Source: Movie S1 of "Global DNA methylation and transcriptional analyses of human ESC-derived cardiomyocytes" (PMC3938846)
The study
The authors direct H9 human embryonic stem cells towards cardiomyocytes in culture with a modified small-molecule protocol, then profile gene expression and DNA methylation in the product, with undifferentiated stem cells and stem-cell-derived neural stem cells for comparison.

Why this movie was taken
It documents the living culture on day 15 of differentiation, on a Matrigel-coated dish. Single H9 cells had been seeded on Matrigel, treated with the GSK3 inhibitor CHIR99021 (12 µmol/L, day 0 to 1), then with the Wnt inhibitor IWP4 (5 µmol/L, from day 3 for 48 h), and kept in RPMI/B27 from day 5. Movies S2 and S3 show subcultured cells on day 25; this one appears to precede re-plating. It is a single greyscale panel of transmitted light, taken on an Olympus IX51 inverted microscope with a 4x objective. No fluorescent marker is described. No clock or scale bar is visible in the supplied frames, and the frame interval is not given. The first and last frames look different, so the field may shift.

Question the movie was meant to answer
What do the cells look like and how do they behave at this stage, and how uniform is this across the field?

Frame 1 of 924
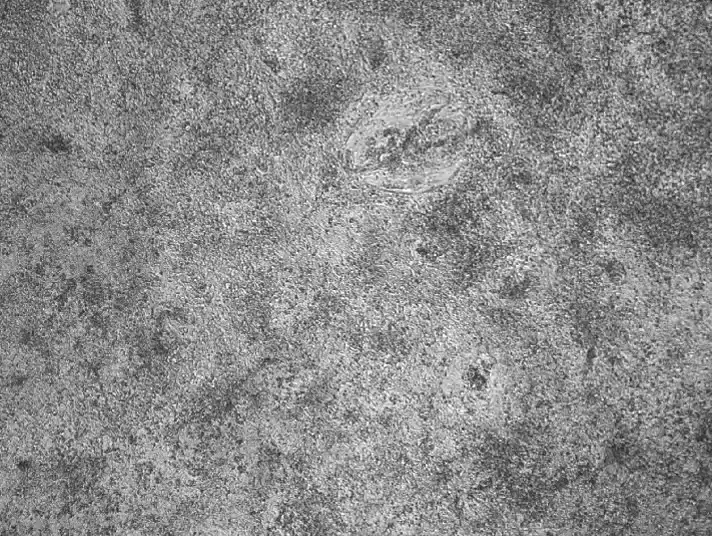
By day 15 the stem-cell-derived cells have grown into a confluent sheet on Matrigel, with grainy, tightly packed cells across almost the whole field. The protocol steers them through development: CHIR99021 blocks GSK3, so β-catenin builds up and pushes pluripotent cells toward mesoderm, and IWP4 then stops Wnt secretion, releasing that mesoderm toward a cardiac fate. In comparable Wnt-modulation cultures, beating usually starts between about days 8 and 12. Pacemaker-like cells fire spontaneously, gap junctions pass the depolarisation on, and calcium entry triggers further release from the sarcoplasmic reticulum, so that myosin pulls on actin in the sarcomeres. The movie can test whether these cells contract, and whether they do so as one coupled sheet or as separate islands.

The sheet is continuous but not uniform. Darker patches are probably thicker, multilayered cells, since contrast here comes from thickness and refraction. One oval area looks smoother and thinner, crossed by dense cords and bordered by curved strands; the sheet may have pulled apart or partly detached there under its own tension, or non-muscle cells may fill it. Without a marker, appearance alone cannot identify cardiomyocytes, and a single frame cannot show beating.

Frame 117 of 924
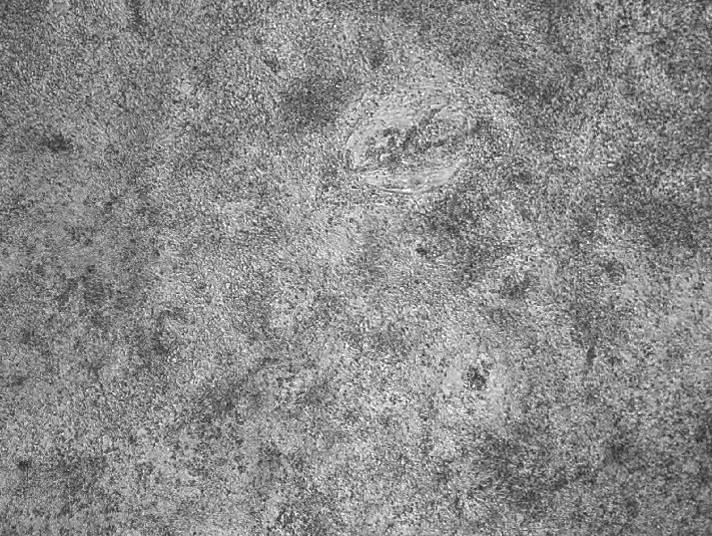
The sheet is beating. Grainy patches over about three quarters of it are pulled back and forth in a steady rhythm, about one beat every 13 frames and roughly nine beats in this stretch. Each twitch is tiny, with local strain of only about 1–3% in the strongest patches, and recoils fully, so the sheet looks unchanged between spaced moments. This is what spontaneously firing cardiomyocytes anchored to Matrigel and to their neighbours should do: calcium rises, sarcomeres shorten, then elastic recoil and calcium removal reset the cells.

The patches share one rate, which suggests electrical coupling, probably through gap junctions. They do not shorten together: peak shortening shifts smoothly from patch to patch across much of the beat, as a spreading wave would do, though passive stretching of neighbours also contributes. In other stem-cell-derived cardiac sheets, one excitation spreads while contraction starts at several sites [PMC7511828].

The oval area and its cords stay essentially still and neither widen nor close. That tissue is probably non-muscle, slack or lifted, and is not a site of visible contraction.

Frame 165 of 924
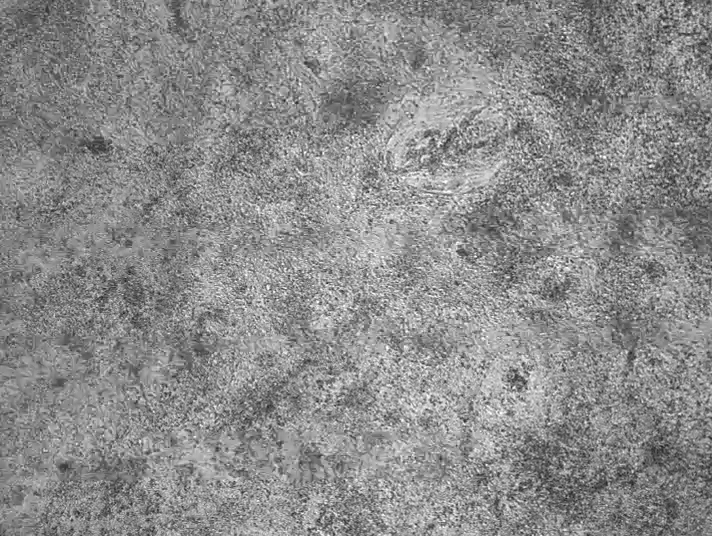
The cells keep beating at the same rate, one twitch about every 13 frames, through the rest of this still stretch. Patches move in different directions and at different points in the beat, as they should when contracting cells draw in their neighbours and stretch the tissue beyond. Near the end a much larger, uniform shift is added: the oval area, dark clumps and thicker patches all move the same way by almost the same amount, so the dish is being moved under the objective. The small rhythmic twitch continues on schedule beneath that travel, so handling does not visibly disturb pacing.

The smearing of the grainy texture comes with the movement and should not be read as cells flattening or detaching. The oval area keeps its outline and internal cords and hardly moves with each beat, so it is a stable, mechanically quiet part of an otherwise beating sheet.

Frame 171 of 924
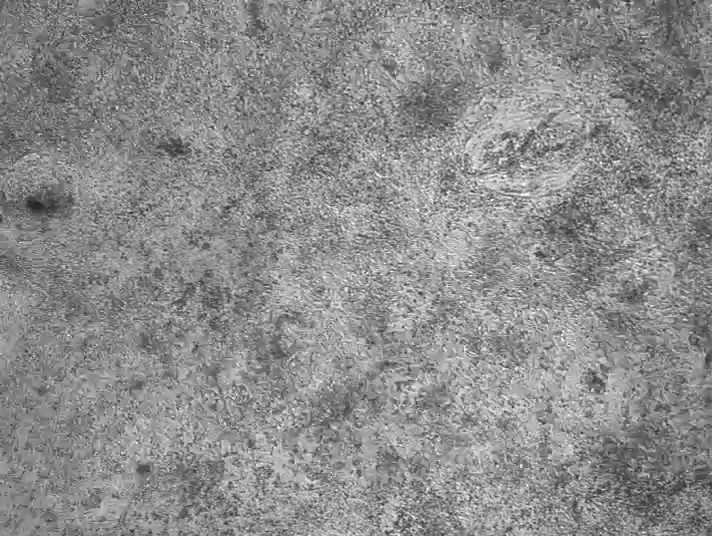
The familiar cells keep twitching on the same schedule while the dish is moved. The oval area, compact clumps and thicker patches travel together, and beneath that shared travel the grainy sheet still shows the small, patch-by-patch pull and recoil. The rhythm is therefore not interrupted by the movement.

What is new is a stretch of culture beyond the earlier edge of view. There the cells form a dense, dark focus beside a paler, smoother rounded zone. It enters the view already formed, so it did not assemble during this interval. Its pairing of dense and smooth tissue loosely resembles the oval area, which makes that oval less likely to be a one-off flaw. Probably cells have piled up or been drawn together by actomyosin tension, leaving thinner tissue alongside, though trapped dead cells could also make a dark mass. Whether this focus itself beats cannot be read yet.

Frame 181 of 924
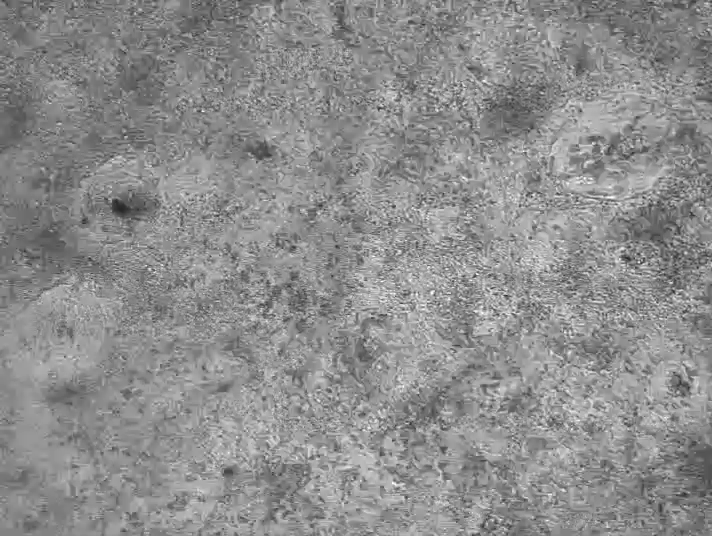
The part of the sheet seen earlier keeps beating in step with its previous rhythm while the dish moves on. The oval area, clumps and dense focus share the large displacement, and the small twitches in the grainy cells continue beneath it. The blurring of the oval's internal cords comes with this travel and video compression, not from cells breaking down.

The newly exposed culture shows that rounded domains recur. The dense focus now appears to lie within a rounded zone with a curved border, rather than simply beside one as I said earlier, and a second, paler rounded area with a faint darker centre lies close by. With the oval, that makes at least three, so a repeated local process is likelier than one chance tear. Cells may have contracted into foci and thinned the surrounding layer, or the sheet may have lifted into shallow domes over trapped fluid. Patches of non-cardiac cells are also possible, and transmitted light at 4x cannot separate these.

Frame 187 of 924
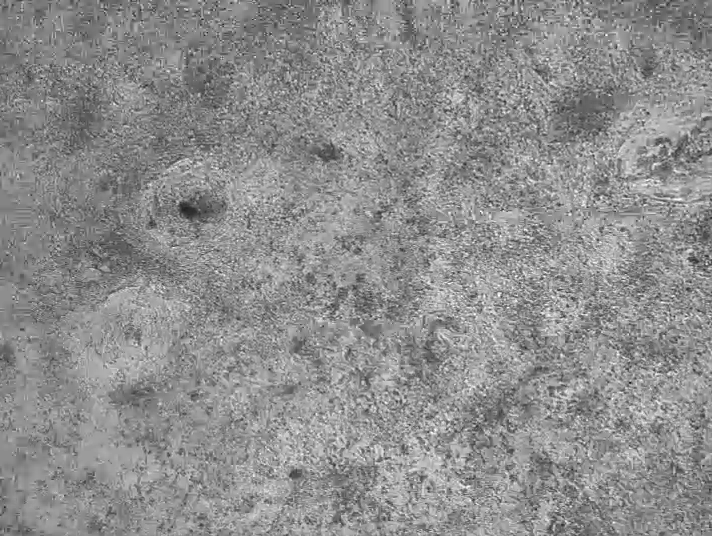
The cells seen earlier continue to twitch at the expected moments of their rhythm, although the dish is still travelling and carrying the dense focus, the oval and the small clumps together. That shared motion belongs to the dish; the small local motions beneath it belong to the beating sheet.

The paler rounded domain is now wholly in view. Cells form a smooth, pale disc around a small dark centre, while its neighbour has a much denser, off-centre core inside a curved rim. A darker band of tissue, probably thicker or sloping, lies between them. That centre-and-rim layout could come from cells gathering into a focus under actomyosin tension, but shallow blistering fits too: in other cultures, epithelial cells pump fluid beneath themselves and lift into domes, and cardiac differentiations often contain some non-muscle cells. Because the three domains differ in their centres, they may be stages of one process or different cell populations.

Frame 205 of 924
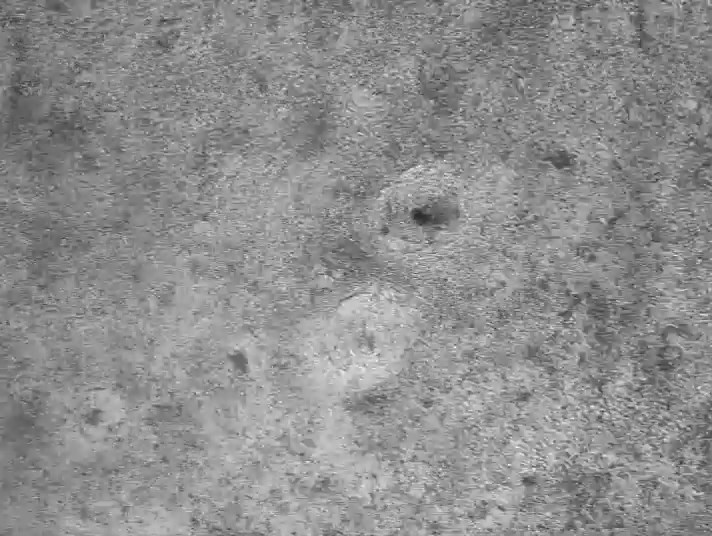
Beating continues in the familiar part of the sheet for as long as enough of it stays in view, on the rhythm set before the dish moved. The travel then speeds up, carrying the dense focus, the pale disc and the small clumps together while the oval leaves view, and late in this stretch the twitch can no longer be followed reliably. The disc looks brighter as it nears mid-field, where illumination probably differs, so I would not read that as the cells thinning. The streaked cell texture is motion smear, not alignment of myofibrils or cells.

The newly exposed sheet is still continuous, and it contains a much smaller pale patch around a dark centre, along with an isolated compact clump that lacks an obvious pale surround. If that small patch belongs with the larger domains, the same local process may be operating at different sizes, such as cells gathering into a focus or the sheet lifting slightly. The bare clump shows that piled-up cells or debris need not come with a rounded domain. Whether these particular structures beat cannot be judged until the dish is still.

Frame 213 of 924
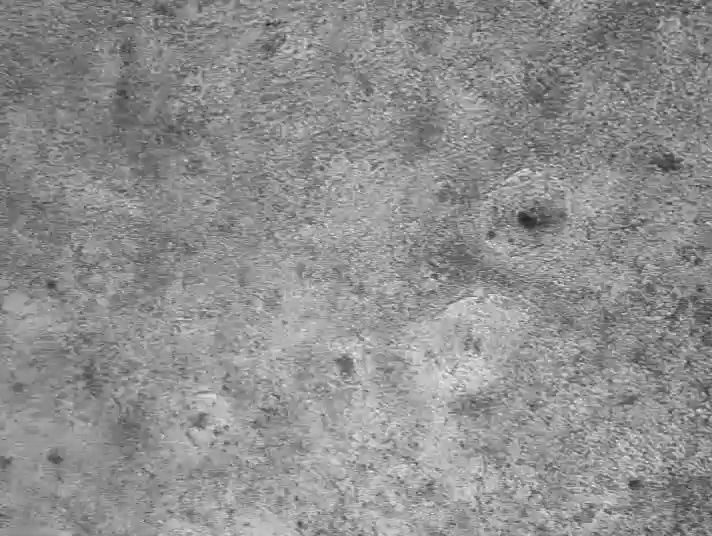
The sheet's beating is hard to follow here, because most of the tissue whose rhythm is known has left view and the dish is moving fast. The dense focus, pale disc, small patch and isolated clump keep their overall arrangement, which shows only that the travel is shared; twitches far smaller than the travel would not disturb it. There is no sign that pacing has stopped.

The rounded domains look more alike now. The small patch has a bright arc on the same side of its edge as the two larger ones, which is what light bending at a sloped surface would give. That favours real relief, with the sheet bulging or dipping around each centre, over flat patches of a different cell type, though I cannot tell which way it curves. When the texture briefly sharpens, the disc shows faint concentric lines around its centre. Cells circling a contractile focus could produce them, as could optical rings over a curved layer, and they vanish when the blur returns.

More small dark clumps without pale surrounds enter in the newly exposed sheet. They are probably piled-up or dead cells, so clumping alone does not seem enough to form a domain.

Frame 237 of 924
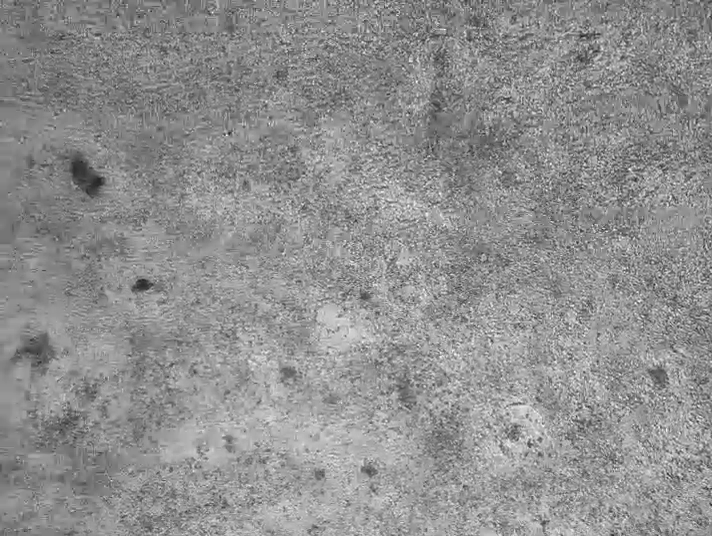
The cells entering view also beat, weakly. Beneath the dish travel, which is fast at first and slows but has not stopped, grainy patches show small pulls and recoils spaced about 13 frames apart, the rate seen in the first region. A shared rate in tissue this far away suggests that one pacemaker drives a coupled sheet, although separate foci firing at similar rates are possible.

The small rounded patch keeps the curved line along the same side of its edge as it crosses the field, which fits real relief in the sheet better than a local lighting effect. Several small dark bodies, perhaps rounded or dying cells, lie beside its centre. Nearby, a smooth, irregular pale patch has neither an obvious core nor a clear arc. It is probably a thin spot or a gap between cells, so not every pale area need share the domains' origin.

Three denser clumps enter from newly exposed culture and travel with the sheet, suggesting they are attached to it rather than drifting. They could be multilayered cells or stuck dead material.

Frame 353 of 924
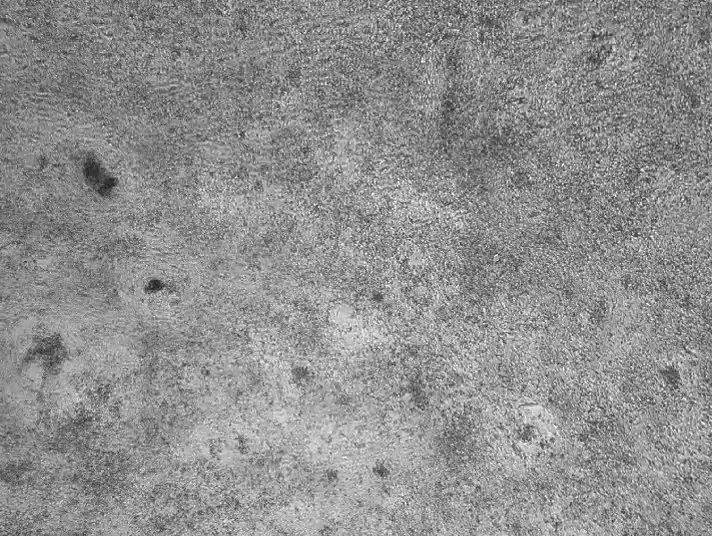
The cells beat steadily here, at about one twitch every 13 frames, now that the dish has finished a last small travel. That is the rate of the first region, so excitation probably spreads through a coupled sheet. The shortening is weaker and patchier: it is detectable in a little over a third of the field, with local strain of about 0.5–1% in the strongest patches, mostly in the grainy sheet beyond the small rounded domain and clumps. Adjoining patches often move half a beat apart, probably because one shortens while its neighbour is stretched. Recoil is complete, so landmarks keep their average spacing.

The three dense clumps and the small rounded domain hardly move with the beat. Dense cores are therefore not visible centres of contraction, and static tension, dead cells or non-muscle tissue fit them better.

With the sheet at rest, its texture sharpens. The smallest dense clump sits in a faint rounded zone of curved lines, either cells circling a piled-up centre or light bending over shallow relief. The irregular pale patch proves partly grainy, so motion blur had exaggerated its smoothness; probably only its small clear core is a thin spot or gap.

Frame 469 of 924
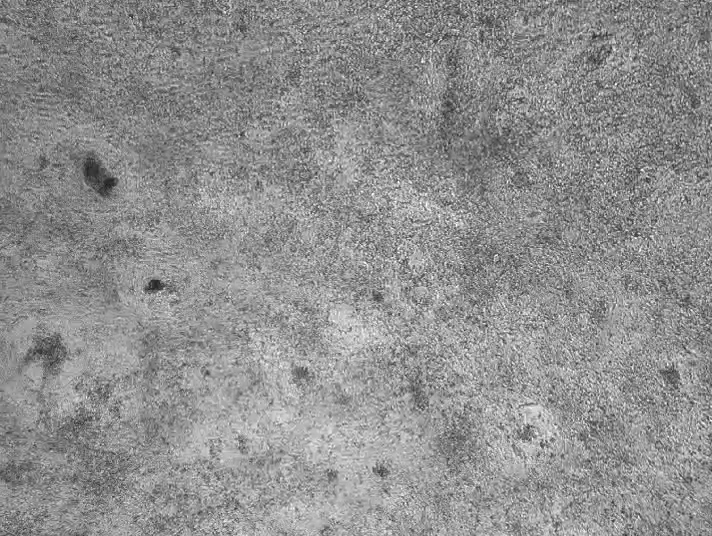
The cells go on beating with a steady rhythm, about nine twitches in this stretch, one every 13 frames or so. Their strength stays about constant, with no fading, speeding up or missed beat, so spontaneous firing and calcium cycling look stable over this time. The motion remains patchy and small: the grainy sheet pulls and recoils, while the dense clumps and the small rounded domain stay essentially still. Differences between patches probably reflect how many cardiomyocytes they hold, how mature their sarcomeres are and how firmly they adhere, none of which is marked here.

The small dark bodies beside the domain's centre also stay put, so they are probably embedded in or stuck to the sheet rather than loose. The domain neither swells nor collapses, and its stillness means it is not being pumped by the beat. Fluid-filled relief and a static gathering of cells could both look like this. The slight softening of the pale patch's clear core is probably video compression, not cells closing a gap.

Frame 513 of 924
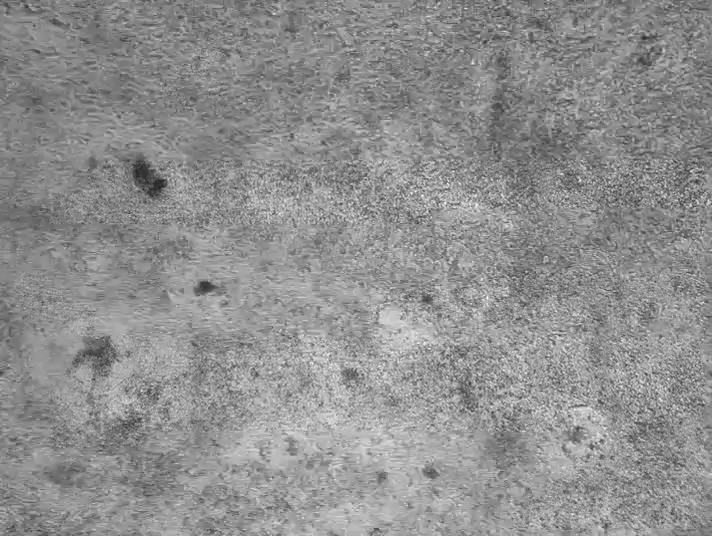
The grainy sheet beats on at the same rate, one twitch about every 13 frames, until the dish moves again just at the end. The beat moves patches by differing amounts and at different moments, whereas the new shift carries the clumps, the pale patch and the small rounded domain together, so the two motions can be told apart. During the rest before that shift, the dense clumps and the domain stayed almost still while nearby sheet twitched, which argues that they contain little actively shortening muscle or are mechanically shielded from it.

While the dish was still, the faint curved lines around the smallest dense clump kept the same pattern, so they probably belong to the sheet rather than to image noise. Cells arranged around a piled-up centre, or light bending over shallow relief, would both be this stable, so neither is favoured. The lines vanish only when the travel smears the texture into smooth bands, which should not be read as cells flattening or the layer thinning. The strip of sheet entering view is too blurred to judge.

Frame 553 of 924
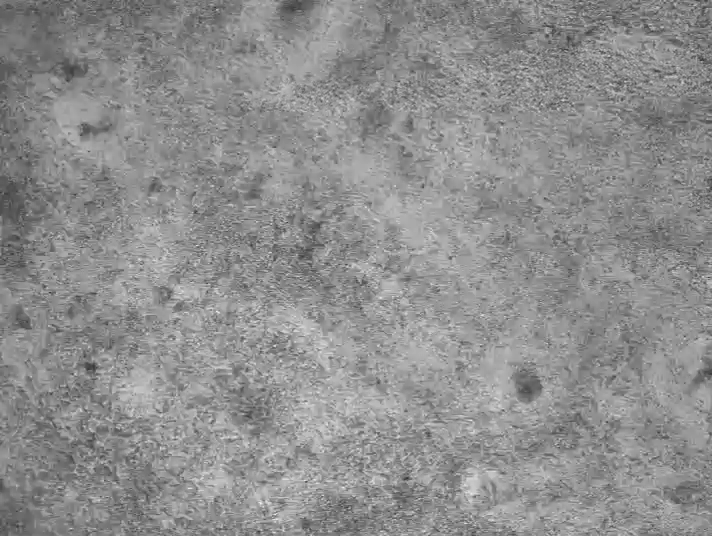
The familiar cells probably keep beating on schedule early in this travel, since weak local twitches at the previous rhythm remain beneath the shared motion. Once they have left view, the twitch of the newly exposed sheet cannot be read: the dish moves fast, slows, then quickens slightly, and the clumps simply travel with it.

Rounded domains prove to be common in this part of the culture. I had singled out the smallest clump as domain-like, but the branched clump, now fully in view, has a clearer pale surround with a curved rim. A compact round clump beyond it has a fainter halo and, when blur eases, fine rings. Another dark core with a broad curved border lies at the edge of view, and a small pale patch with an off-centre core enters last.

So many cores with pale surrounds favour a local process repeated across the sheet. Cells may have been gathered by steady actomyosin tension, but the clumps were nearly still while the sheet beat around them, so rhythmic contraction at the cores is not what shows; shallow lifting also fits. One small bright rounded body with internal ridges lacks a dark core. It may be a blister or fold, so a dense core may not be needed for relief.

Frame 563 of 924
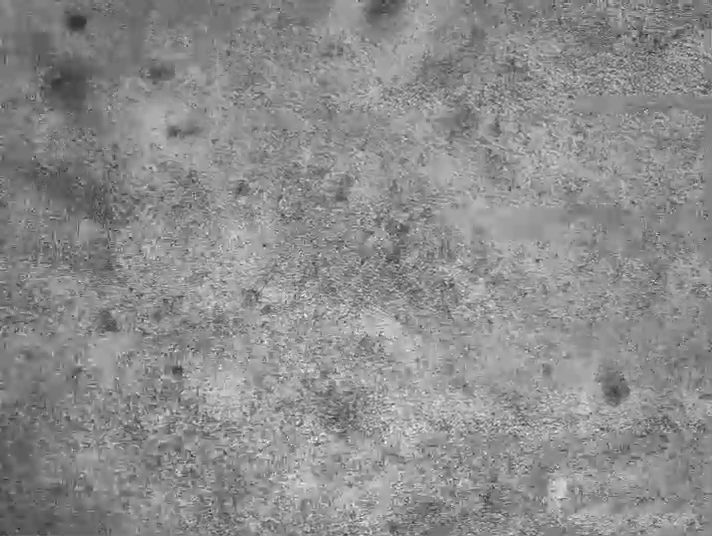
Beating cannot be read in this stretch: the dish travels, gradually slowing, and carries the round clump, the dark core with the broad border and the small off-centre core together. Twitches of the size seen earlier would be hidden, so this neither shows nor rules out contraction here.

The newly exposed sheet looks denser: a compact dark clump enters, followed by a diffuse dark patch and a broad darker band. The band's inner edge was already visible and moves with the cells, so it belongs to the tissue rather than to shading at the edge of the field. It is probably multilayered or sloping, though slightly out-of-focus tissue could look similar. None of these shows a clear pale rim yet, but blur could hide one.

The small off-centre domain had a curved border on one side of its branched core, as others did, until compression smoothed it away. That loss, like the fading ridges in the bright rounded body, is not evidence that relief collapsed.

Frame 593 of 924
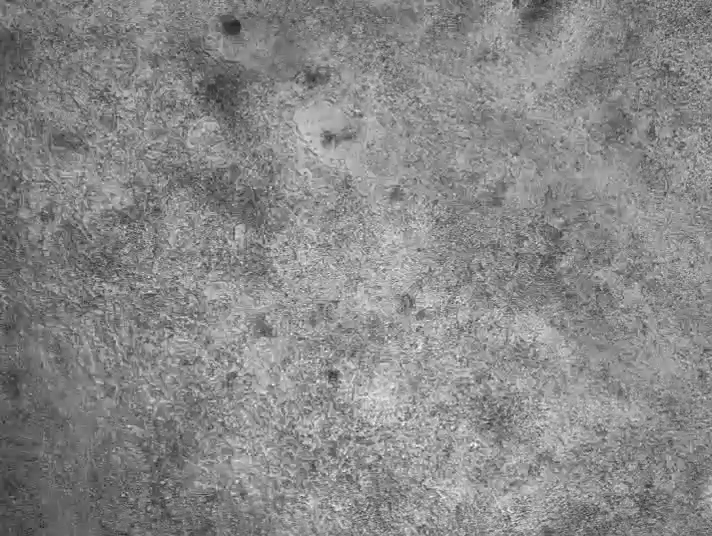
The cells probably go on twitching here. As the dish slows almost to a stop and then speeds up, small local motions in the grainy sheet fall close to the rhythm of one beat every 13 frames, beneath a shared travel that carries the compact clump, the off-centre domain and the dark core with the broad border. The evidence is weaker than in a still dish.

During the slow phase the off-centre domain regains its smooth pale disc and curved border, so its relief had persisted through the blur. Between the diffuse dark patch and the darker band, cells form another rounded pale area with a fine rim but no obvious core of its own. With the earlier coreless body, this suggests a dense focus is not essential, which slightly favours local lifting or folding over gathering alone.

The darker band is narrower than I thought: it is a slanting strip with grainy sheet on both sides, probably a thicker ridge between domains. In the newly exposed sheet some texture runs across the direction of travel, so it is not simple smear; elongated non-muscle cells are possible, but compression could mimic them.

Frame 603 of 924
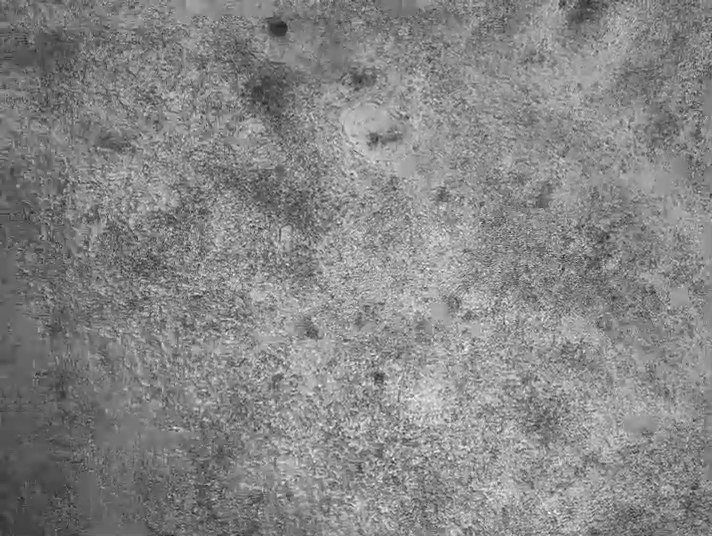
The sheet probably keeps beating beneath the last of this travel. The dish moves at a lower, fairly even speed, carrying the compact clump, the off-centre domain and the small dark clumps together, while small local motions in the grainy sheet still fall near the rhythm of one beat every 13 frames.

Where the texture sharpens, the off-centre domain shows short nested arcs on the side opposite its earlier border, so its rim partly encircles the disc rather than lying on one side only. A sloping edge most of the way round suggests a discrete bulge or dip, but cells wrapped around the branched core would look similar. The coreless pale area briefly shows a curved edge too, which fits relief without a dense focus.

The texture running across the direction of travel moves with the sheet and survives the sharpening, so it is somewhat likelier to reflect cell arrangement. Newly smooth spots beside the domain are probably compression, not thinning cells.

